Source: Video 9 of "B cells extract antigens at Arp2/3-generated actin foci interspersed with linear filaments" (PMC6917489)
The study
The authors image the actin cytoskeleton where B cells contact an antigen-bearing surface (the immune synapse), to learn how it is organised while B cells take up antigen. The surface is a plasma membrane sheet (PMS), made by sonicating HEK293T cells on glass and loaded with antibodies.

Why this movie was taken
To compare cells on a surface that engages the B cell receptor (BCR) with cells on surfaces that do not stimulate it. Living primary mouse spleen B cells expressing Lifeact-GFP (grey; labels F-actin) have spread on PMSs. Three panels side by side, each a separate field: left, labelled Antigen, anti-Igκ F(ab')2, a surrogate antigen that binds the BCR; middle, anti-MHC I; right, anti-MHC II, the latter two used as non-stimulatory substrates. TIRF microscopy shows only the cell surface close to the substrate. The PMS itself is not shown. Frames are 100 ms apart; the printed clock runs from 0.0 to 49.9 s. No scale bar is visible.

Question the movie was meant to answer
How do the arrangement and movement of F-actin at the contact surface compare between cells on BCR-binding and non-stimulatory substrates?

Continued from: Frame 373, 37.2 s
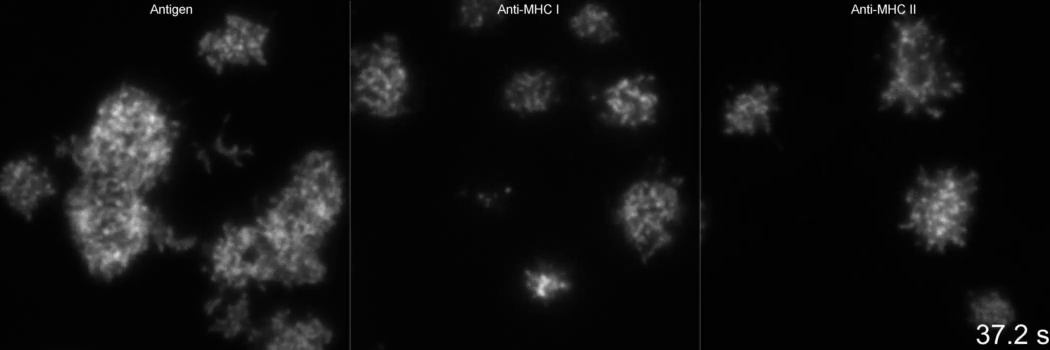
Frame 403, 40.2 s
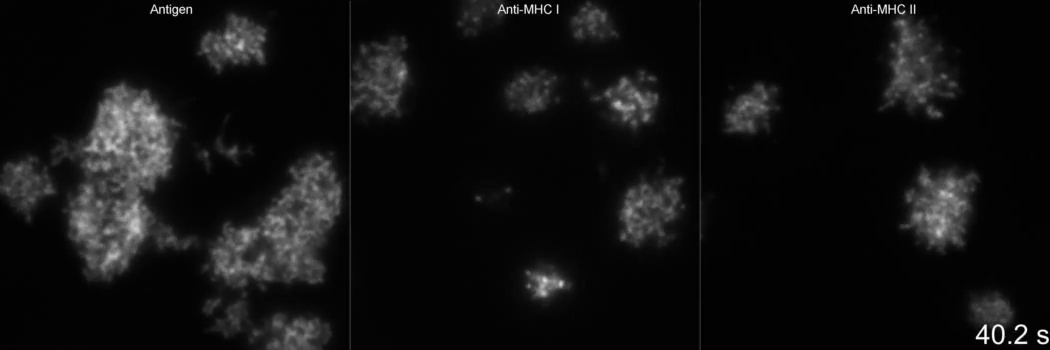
The B cell on anti-MHC II largely closes the actin gap it opened a few seconds ago, so its ring is a passing arrangement. In the uppermost cell, the dim centre stays open to about 38.7 s, then mostly fills with haze and puncta by 40.2 s, having lasted roughly three seconds. On antigen, the lower-right cell's dim centre also fills to a small remnant by about 40 s, much as it did near 9 s, so this is a site where gaps recur rather than a permanent hole. Branched nucleation probably fills both gaps, although membrane settling into the TIRF zone could contribute.

In the abutting antigen pair, the lower partner keeps a dense right-flank patch throughout and draws its lower-edge focus into an oblique bar by about 39.7 s. The upper cell shifts actin from its right margin, bright at 38.2 s, toward its lower left, beside a persistently thin zone at the junction.

On anti-MHC I, the large right-hand cell loses its pointed lower margin by about 39.2 s, and the tiny contact is reduced to two foci, one at each end. The upper right-hand cell shows an outlying focus beyond its left margin from about 38 s, probably the tip of a thin protrusion.

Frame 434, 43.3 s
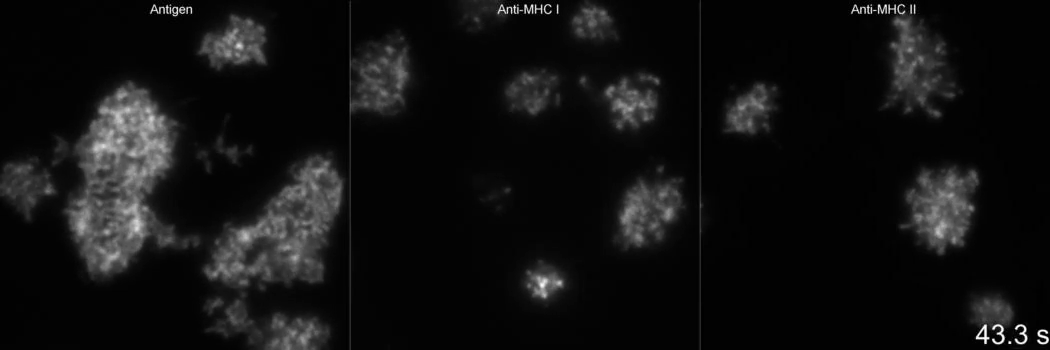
The B cells on antigen assemble short, roughly parallel actin strands in the thin zone where the abutting pair meets. The strands become aligned along the junction from about 41.5 s, are most ordered near 42.7 s and are still there at 43.3 s. The parallel strands seen near this junction at about 9.6 s pointed more nearly from one cell toward the other, so these are not the same array re-forming. They are probably small bundles or closely spaced membrane folds where the two cells meet, though the cell each belongs to cannot be told. The lower partner keeps its right-flank patch, now about nine seconds old, while its lower-edge bar loosens by about 41.8 s. The upper cell loses its lower-left strands and gathers a focus higher on the left by about 42.8 s, again in its enriched region. The lower-right cell reopens its dim centre as an oblique cleft.

On anti-MHC I, the tiny contact dims both its foci by about 41.4 s, and the large right-hand cell condenses its mesh into clumps. The uppermost anti-MHC II cell shows clearer short strands at its lower margin by 43.3 s.

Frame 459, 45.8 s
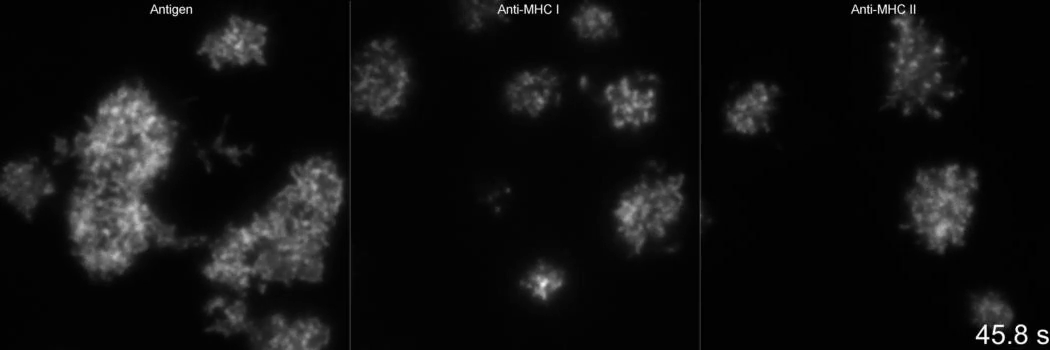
The B cells on antigen dismantle the parallel strands at the junction of the abutting pair and reinforce actin nearby. The strands lose their regular spacing by about 44.6 s and become irregular mesh by 45.8 s, so this ordered array lasted roughly three seconds. Small bundles may have been severed, or membrane folds may have flattened.

From about 44.6 s, the upper cell builds a dense oblique band along its lower right margin, while its left-side focus fades after about 45.4 s and a dim gap opens between them. Filament assembly probably shifts between sites, although a change in membrane height could contribute. The lower partner keeps its right-flank patch, now about eleven seconds old, so some concentrations outlast the usual few seconds.

On anti-MHC I, the upper right-hand cell joins foci into short bands that outline small open meshes, and the tiny contact still holds through a few foci. The uppermost anti-MHC II cell's strands at its lower right give way to puncta while one at its lower left remains, again without BCR engagement.

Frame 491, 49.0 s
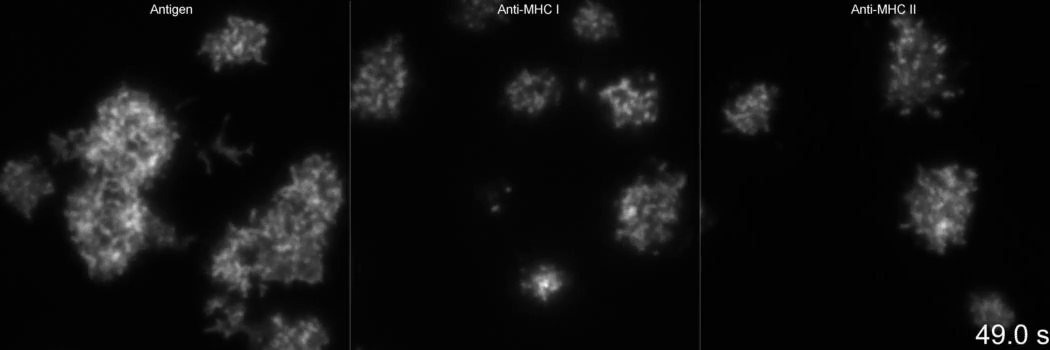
The B cell on antigen withdraws a side extension from the contact while keeping the dense mesh behind it. In the lower partner of the abutting pair, the arm reaching toward the lower-right cell loses its outer part from about 46 s and is a short, hazy stub by 49.0 s. Actin disassembly with retraction is likely, though the arm could have lifted out of the TIRF zone. The adjoining right-flank patch persists at about fourteen seconds and tightens into a bright focus. The upper cell's oblique band shrinks to a compact focus by 49.0 s, beside a central gap, and a looped fold extends from its left margin. The lower-right cell rounds its dim centre again, while its opposite, lower-right lobe loses mesh contrast and becomes a smooth haze with sparse foci, as if filaments there thinned or the membrane rose.

Without BCR engagement, the large lower anti-MHC II cell gains a focus by 47.4 s that persists, and the leftmost draws out a curved strand. On anti-MHC I, the upper right-hand cell builds a bright, connected strand at its upper left, and the tiny contact brightens one focus. Rapid remodelling and extended strands thus still occur on all three substrates.

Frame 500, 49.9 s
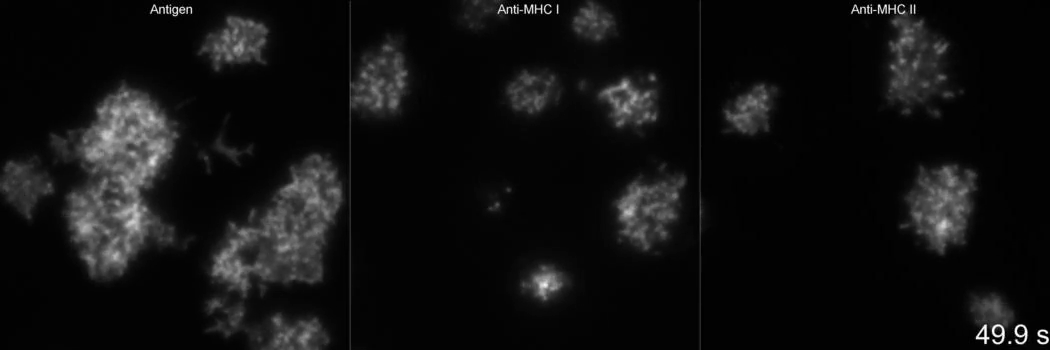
The B cells finish the movie still remodelling contact-surface actin. On antigen, the upper cell of the abutting pair partly fills its central gap with mesh by 49.9 s, and its compact lower-right focus dims a little. The lower partner's long-lived right-flank patch opens from a compact focus into branching strands but stays dense. Branched nucleation and severing probably continue together there, while the site itself outlasts its filament pattern. The arm stub stays hazy without retracting further, and the lower-right cell keeps its ring.

Without BCR engagement, the large right-hand anti-MHC I cell spreads its left-side focus into finer strands, whereas the large lower anti-MHC II cell keeps its focus.

Over 50 s, foci, strands and gaps turn over on all three substrates at overlapping rates: pattern correlation after 1 s is 0.90 to 0.93 in antigen cells, 0.84 to 0.96 on anti-MHC I and 0.93 to 0.95 on anti-MHC II. The largest, densest contacts are on antigen, but not every antigen cell differs from the others. The foci-and-strand organisation therefore does not need BCR engagement. BCR signalling may enlarge and densify it, though few cells are shown and neither signalling nor nucleators are labelled.

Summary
B cells hold antigen-bearing membranes through a contact zone whose actin they continually rebuild. Known work assigns BCR signalling, Arp2/3 and formins to this assembly; none is labelled here. The cells have already attached at 0.0 s. Antigen footprints change little through 49.9 s, so actin gain and loss are roughly balanced there; some non-stimulatory contacts drift more, the leftmost anti-MHC I cell growing and the leftmost and uppermost anti-MHC II cells shrinking. On antigen, dense networks keep about 0.9 of their pattern correlation after one second and about two thirds after five. The upper cell of the abutting pair builds a patch around 3 to 4 s and loosens it by 9.6 s, while its left side stays enriched throughout. The lower-right cell's dim centre nearly closes at about 9 s, widens about five-fold by 14 s and nearly closes again at about 40 s. Parallel strands align along the pair's junction at about 41.5 s and become mesh by 45.8 s.

Without BCR engagement, actin also remodels: an anti-MHC I cell sharpens an arc by 23.8 s and loses it by 26.9 s, a tiny anti-MHC I contact almost vanishes at 17 s and then spreads to its fullest at 27 s, and an anti-MHC II cell opens a gap at about 35.7 s that largely fills by 40.2 s. Local nucleation and disassembly probably drive these changes, although membrane height could contribute.

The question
The movie answers this partly. On all three substrates, F-actin forms foci, short strands and gaps that rearrange over seconds. Pattern turnover overlaps: correlation after 1 s is 0.90 to 0.93 on antigen, 0.84 to 0.96 on anti-MHC I and 0.93 to 0.95 on anti-MHC II, and the density and lifetime of foci overlap too. Net radial flow is weak everywhere; only the uppermost anti-MHC II cell, which is shrinking, moves appreciably inward. This disordered mix of foci and short filaments resembles primary B cells on anti-IgM without integrin ligand in other work (PMC9142150). The largest, densest contacts are on antigen, but the large lower anti-MHC II cell is densely filled and some antigen contacts are small. In the same study's inhibitor movies, untreated cells on antigen range from dense sheets to small contacts with separate foci, so density in these few cells is not a reliable signature of BCR engagement. Arp2/3 inhibition there leaves contacts dominated by strands and spikes, which supports Arp2/3 as the source of foci. The foci-and-strand organisation and its movement thus do not require BCR engagement, which may enlarge and densify it.

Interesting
1. Actin sites outlast their filament pattern. The upper antigen cell's left side stays enriched, and its partner keeps a right-flank patch from about 34.5 s to the end. Nucleators or BCR clusters may linger there. I am fairly sure of the persistence, unsure of the cause. Image Lifeact with labelled antigen and Arp2/3, then inhibit Arp2/3.

2. The lower-right antigen cell keeps a dim spot at one place, yet its size varies about five-fold and it nearly closes twice, whereas rings on anti-MHC I and II come and go within seconds. It could be a recurrent actin-poor domain or raised membrane. I am confident of the recurrence, not that antigen causes it. Add a membrane dye, measure membrane height by variable-angle TIRF, and compare many cells.

3. The isolated branched structure on antigen keeps its outline for 50 s while actin inside it turns over: its intensity pattern changes about as fast as the cells' own, foci brighten near 16 and 40 s, and the separate patch beside it thins. It therefore looks like a living protrusion or active fragment rather than inert debris. Its identity is uncertain. Confocal stacks would reveal any attached body, and photobleaching would measure turnover.

